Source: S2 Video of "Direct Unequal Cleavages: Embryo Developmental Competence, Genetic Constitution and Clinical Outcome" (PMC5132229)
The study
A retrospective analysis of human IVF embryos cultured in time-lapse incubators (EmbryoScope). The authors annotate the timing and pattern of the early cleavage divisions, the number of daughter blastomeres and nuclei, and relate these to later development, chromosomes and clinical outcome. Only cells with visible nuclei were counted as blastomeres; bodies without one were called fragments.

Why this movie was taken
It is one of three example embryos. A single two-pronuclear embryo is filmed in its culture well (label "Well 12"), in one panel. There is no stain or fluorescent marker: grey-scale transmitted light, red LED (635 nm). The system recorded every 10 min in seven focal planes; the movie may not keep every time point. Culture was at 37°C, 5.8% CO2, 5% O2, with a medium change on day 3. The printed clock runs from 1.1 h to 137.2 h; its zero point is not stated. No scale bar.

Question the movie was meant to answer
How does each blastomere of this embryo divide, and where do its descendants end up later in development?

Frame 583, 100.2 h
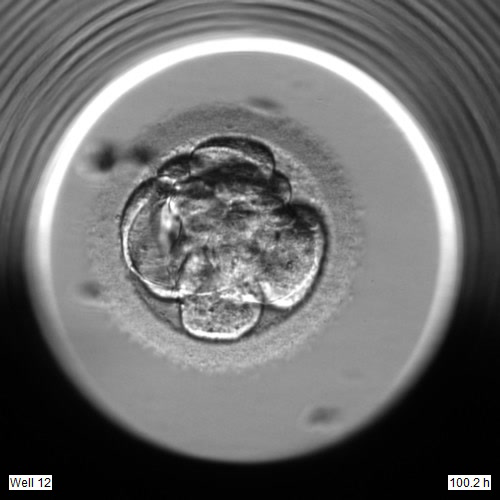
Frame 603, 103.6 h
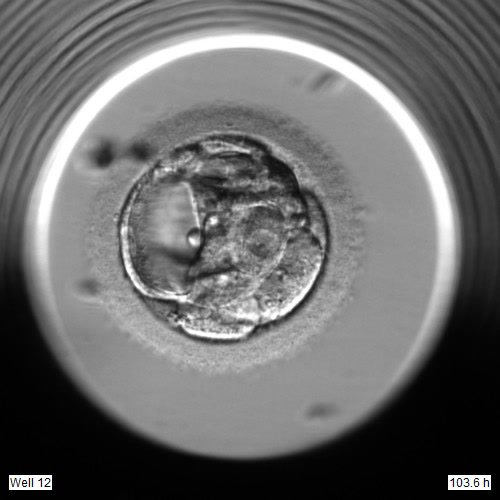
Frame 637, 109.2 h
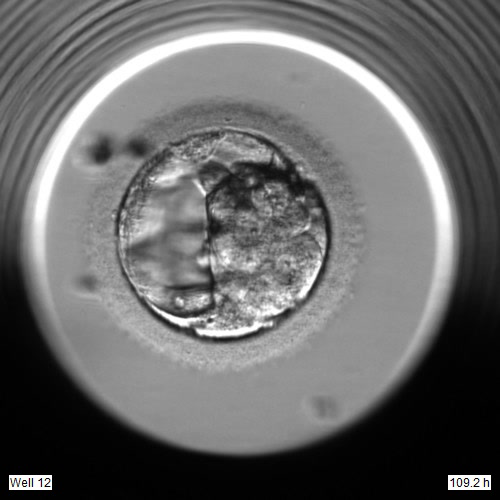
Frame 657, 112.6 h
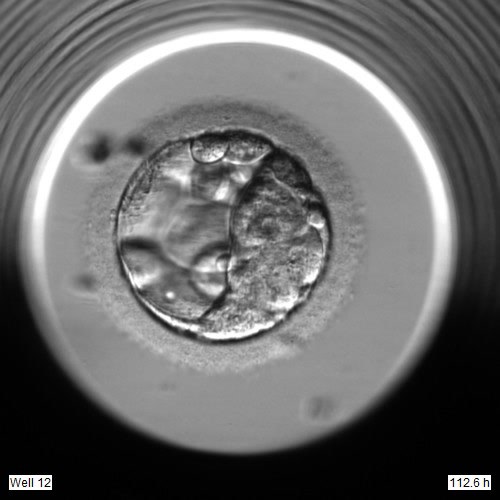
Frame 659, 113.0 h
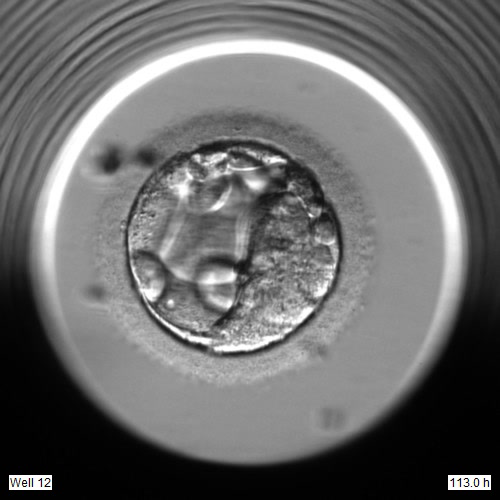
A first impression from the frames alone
The final outside crescent sits nearer the right-hand cell's site than the lower cell's. At 98.6-103.6 h the lower excluded cell lies at the bottom, and a larger granular cell lies at the right to lower right. At 114-121.6 h a notch at the upper right leads into a granular layer along the lower-right flank. At 125.8-126.8 h the crescent occupies the lower right, while the bottom wall is thin. The summary assigns it probably to the tripolar lower cell. Position equally or better supports the right-hand cell, whose parent is unknown, or both cells pressed together. This alters the answer about where the abnormal lineage ended up.

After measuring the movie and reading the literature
Bottom excluded cell slides into outside crescent
In this one human embryo, the excluded cell first seen at the bottom slides about 27 degrees round toward the lower right and becomes the larger part of the granular crescent outside the blastocyst, next to a second outside body whose origin cannot be settled.

What could not be tested comes first. There is one embryo, one focal plane, no label and no sequencing, so the parentage of the outside bodies is unknown.

When a human blastomere divides into three, its daughters are often left outside the blastocyst. The first reader asked which outside cell makes the granular crescent at lower right, and argued from position that the right-hand cell fits equally well or better than the bottom cell, or that both are pressed together.

The starting positions are real: at 103.6 h the lower cell touches the zona at about 73-116 degrees (90 is 6 o'clock) and the right-hand complex at about -20 to 65. But the lower cell then moves. Its left edge, found in 58 of 60 frames, goes from a median of 118.5 to 91.5 degrees, in steps and with a small reversal. The notch at its right goes from 70-80 through 57, 48 and 39 to about 35 at frame 717. The zona did not turn in 55 of 60 frames; five are poor matches. So the cell slides inside a fixed zona, and the first half of the reader's refuting test is met.

The second half, the right-hand cell entering the wall or mass, is undecided. That 'cell' is at least two overlapping bodies, and a third piece lies between it and the lower cell. As the blastocyst shrinks from the zona at frames 683-705, the outermost right body dwindles. At frames 717 and 719 two granular bodies lie outside a curved wall, at about -3 to 33 and 35 to 88 degrees. Following the notches, the upper one is more likely the former middle piece, but two-frame gaps and notches lost on expansion leave this open. After 721 the seam disappears.

So the lower cell very likely contributes (0.85) and probably with at least one other body (0.65). The right-hand cell alone is unlikely (0.05). The reader's 'both together' is right in form, but the partner is not shown to be the right-hand cell (about 0.3).

The source caption already says the three daughters, in the plural, 'were extruded ... (4 o'clock position)', which sits near the junction of the two bodies. No figure opened shows this embryo. S3 shows a similar crescent, S1 cannot test it. Excluded cells on the outside of blastocysts are known (PMC5575028; PMC10772106). What is left is a detail of route in one embryo.

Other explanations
1. Right-hand cell alone makes the crescent: 0.05. For: its starting site overlaps the lower right. Against: the lower cell moves there (58 of 60 frames), while the outermost right body shrinks.
2. Lower plus original right-hand outer body: 0.3. For: a body lies at about -3 to 33 deg in 717 and 719; at 707 a hazy right body is still there. Against: notch continuity makes that body the middle piece.
3. Lower plus middle piece, right-hand outer body lost into mass, wall or another focal plane: 0.35. For: both notches drift together, and the lower body keeps a width of about 48-51 deg over 699-717. Against: the two-frame steps at 705-709 and 711-713 leave gaps.
4. Lower and middle pieces fuse, and the notch at 35 in 717 is the older one: 0.1. For: a notch at 35-42 existed at 639-681. Against: that notch had already moved to 20-28 by 701-707.
5. Lower cell alone, the upper body being part of the embryo: 0.15. For: the right-hand body dwindles. Against: a bright wall line separates the upper body from the mass at 717-719.
6. Thick wall or rotation: 0.05. Against: the wall is visible inside the crescent at 735-741; the zona is fixed, and at 501-601 the two edges approach each other.

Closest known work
PMC5132229 (source, passages opened): same embryo, same end site for DUC-2 daughters; no cell-by-cell route. Nearest other paper, PMC5575028 (passages opened): after abnormal mitoses in human embryos, cells failed to be incorporated at compaction and remained on the outer surface of the blastocyst; 11 excluded cells from 7 blastocysts were sampled. Same fate, with genetics; sliding is not described in the passages read. PMC10772106 (passages opened): 835 blastocysts, abnormal cleavage and excluded or extruded cells; population level. PMC7539487 and PMC10310642: search abstracts only; debris or arrested cells compared genetically with the blastocyst. Left as new: only the route and make-up in one embryo.

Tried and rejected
Forced path for the right notch stuck at 68 deg after frame 640: discarded. The forced upper-edge path was unreliable late: not used. My first reading, that the upper body at 717-719 is the right-hand cell, was dropped when denser peaks and strips showed a third piece. Back-tracing parents at 237-319, 313-357, 361-441 and 445-555 gave no secure lineage, so 'tripolar lower cell' is not verified. The lower-left granular cell takes shape at 481-489 where two outlines become one: fusion or overlap, unresolved.

